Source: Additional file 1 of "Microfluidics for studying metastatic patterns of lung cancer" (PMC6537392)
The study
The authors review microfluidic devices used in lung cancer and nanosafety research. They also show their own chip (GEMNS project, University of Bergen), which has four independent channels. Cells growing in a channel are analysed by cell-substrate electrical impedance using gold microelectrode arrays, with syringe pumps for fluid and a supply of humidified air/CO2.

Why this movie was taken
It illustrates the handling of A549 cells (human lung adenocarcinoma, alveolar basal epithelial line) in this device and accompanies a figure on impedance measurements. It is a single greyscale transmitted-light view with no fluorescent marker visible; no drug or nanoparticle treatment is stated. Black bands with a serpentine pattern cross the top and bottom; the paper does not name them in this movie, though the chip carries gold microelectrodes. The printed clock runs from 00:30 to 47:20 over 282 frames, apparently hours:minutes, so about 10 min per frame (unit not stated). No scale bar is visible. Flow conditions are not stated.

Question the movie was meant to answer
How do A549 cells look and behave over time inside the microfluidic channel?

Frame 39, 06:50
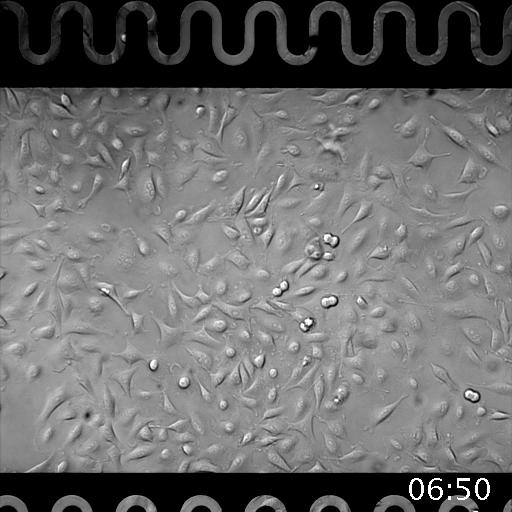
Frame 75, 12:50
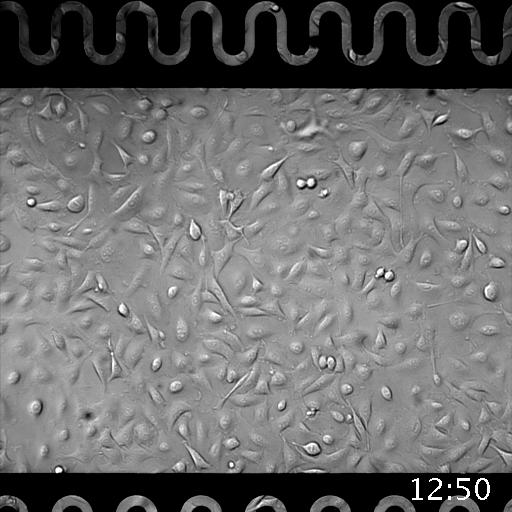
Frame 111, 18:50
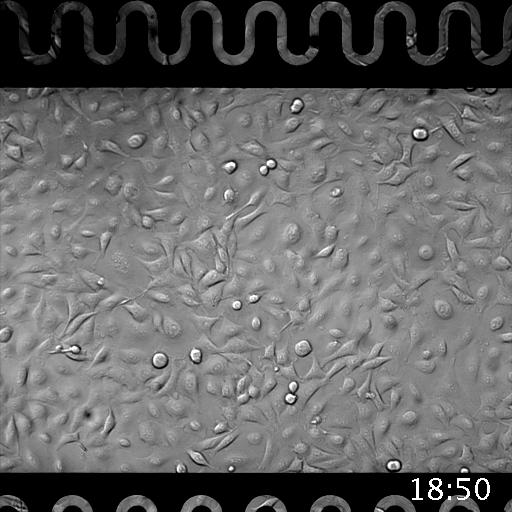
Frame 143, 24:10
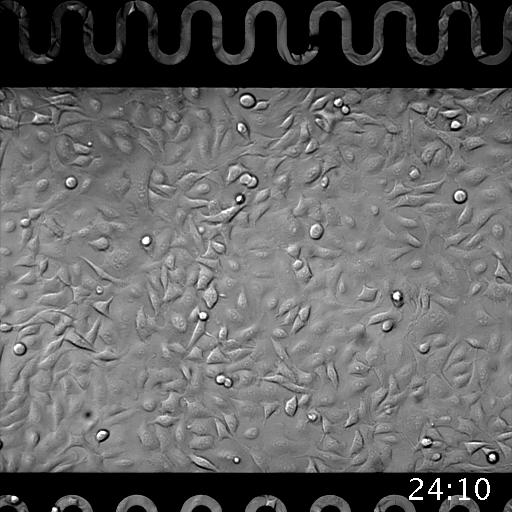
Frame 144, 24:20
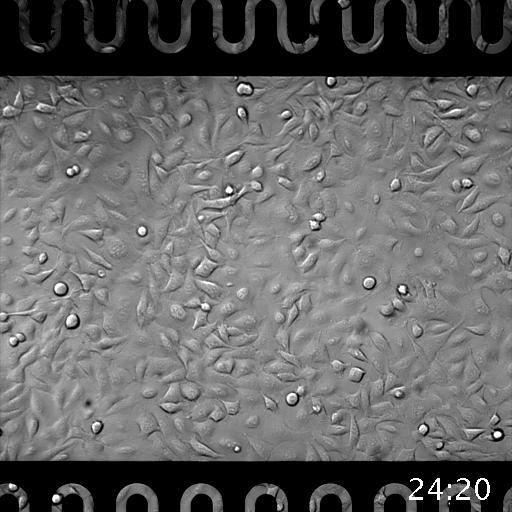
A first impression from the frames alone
A three-way division is apparently followed by re-fusion into one broad, nearly stationary cell. Frames: the largest seeded sphere blebs at 01:10 and is three round daughters by 01:40. They flatten, overlap from 03:10, and by 05:00 only one very broad, thin cell with a grainy centre is visible there. It holds its place for many hours while neighbours pass. Knowledge: tripolar mitosis often fails cytokinesis and can produce polyploid cells. Inference: this could be the birth of a polyploid giant cell in untreated culture, one that loses motility and perhaps leaves the cycle. The lineage link across overlap is not certain.

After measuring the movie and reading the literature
Giant cancer cell splits in three, apparently re-merges
In one of one clear case, an unusually large lung cancer cell in an untreated culture split into three daughters that appear, without any membrane label to prove it, to merge back within about three hours into one broad cell that was not seen to divide for the next 28 hours.

The decisive test, membrane and DNA labels across the merger, cannot be run on this label-free movie, and there is no second movie. What follows is one event in one cell.

The largest sphere seeded in an untreated A549 culture was unusual before it divided. It measured 13-14.5 px across, against a median of 7.5 px for 167 seeded spheres and 8.5-9.5 px for five cells about to divide. By bright area alone it barely exceeded the next largest. It was possibly already polyploid (inference). Between 01:00 and 01:10 the sphere became a blebbing three-lobed mass, then three rounded bodies of 9, 8 and 7 px. This three-way division is clear.

The daughters spread with their own ruffled edges until about 03:00. The ridge of the lower-left daughter then faded in place, from 33.6 at 03:00 to 1.6 at 03:30, while the ridge of a neighbouring spindle persisted. The dark dip between the other two fell from 41 at 03:00 to 5-11 between 03:50 and 04:40, against 26-41 for the neighbour control until 04:30 and 15 at 04:40. Two granular centres became one, and nothing was seen to leave. I read this as recombination of all three daughters, probability 0.6. Flattening also removes contrast, and the control cell was thicker, so merger of only two daughters remains a real alternative.

The product was a broad, flat cell, though its spacing exceeded the neighbours' 95th percentile at only one of four times. It was followed for 28 h. All 25 frames flagged by a rounding test in that period were inspected, and none shows this cell dividing. Its identity after about f200 is uncertain. It was not unusually still: it ranked 0.02-0.81 among neighbours in six 3-h windows and 0.92 in one 6-h window. So loss of motility is not supported, and leaving the cycle is untested.

None of 18 other three-body clusters is a clear three-way division. Two show four bodies becoming fewer, which I cannot interpret.

The source paper does not describe this; its Figs 2, 4 and 7 show the chip, bulk impedance and the platform. The phenomenon is known: re-fusion after multi-daughter division in HeLa in a microfluidic device, fusion of daughters after tripolar or tetrapolar segregation in HCT116, and polyploid progeny of spontaneous tripolar mitosis in MCF10A. What remains is one label-free A549 case in which an already large mother appears to be restored.

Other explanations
(a) One daughter, most likely C, slid under or went unseen, so only two merged: about 0.2. For: C fades as a thin sheet. Against: no third body re-emerges in f20-f40 and spindle N is present throughout. 
(b) Fusion after complete abscission: about 0.1. Gives the same picture; untestable here. 
(c) No merger, only thin cells overlapping: about 0.06. For: no membrane label. Against: one contiguous granular centre for 28 h. 
(d) Mother was a clump at seeding: about 0.02. Against: one smooth rim f1-f4. 
(e) Broad cell is another neighbour: about 0.01. Against: continuous centres at 10-min steps. 
(f) Apoptotic fragmentation: about 0.01. Against: all three bodies spread and ruffle.

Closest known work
PMC3382600 (opened): nearest. HeLa in a microfluidic confinement device, label-free; divisions into three or more daughters, some re-fusing after cytokinesis; below 1% multi-daughter divisions unconfined. Same: multi-daughter division and re-fusion seen without labels in a microchannel. Differs: HeLa and imposed confinement; here one A549 cell, no squeezing stated, mother already large, product followed 28 h. That is all that is left as new. 
PMC13267767 (opened): HCT116 after induced genome doubling; daughters of tripolar or tetrapolar segregation often fused into multinuclear cells. 
PMC13325660 (opened): spontaneous tripolar mitosis in MCF10A; about 75% of its TP-NC class polyploid, attributed to cytokinesis failure. 
PMC9957731 (opened): giant ovarian cancer cells whose nuclei divide, fail to form separate cells and fuse. 
PMC6199859 (opened): staurosporine-induced resting giant A549 cells; no three-daughter re-fusion in the passages read. 
PMC6721694 (opened): heat-induced cytokinesis failure and fusion; spontaneous cell-pair fusion 0.2-0.4%. 
PMC4416800 (opened): Reed-Sternberg cells by abscission failure of two sisters. 
PMC5432067, PMC3071733: abstract only.

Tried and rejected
Loss of motility: rejected (template tracking is coarse). 
Breadth as an outlier: weak, 1 of 4 time points above the 95th percentile. 
Repeats: 0 clear in 18 other clusters; two ambiguous, so uniqueness is not claimed. 
Two-way control: eight automatically picked candidates, daughters generally separable while trackable, not all followed with certainty; with the two ambiguous clusters, this control does not establish a re-fusion rate. 
Second large sphere at (275,209): one large cell, no division by f35. 
Edge sphere at (7,132): blebs at f25-f27 but cut by the frame edge, not scored. 
Nuclear count: not possible at this resolution. 
Correction to my first draft: it said seven clusters and 31 inspected frames; the right figures are six clusters in a check and 32 panels in a check.

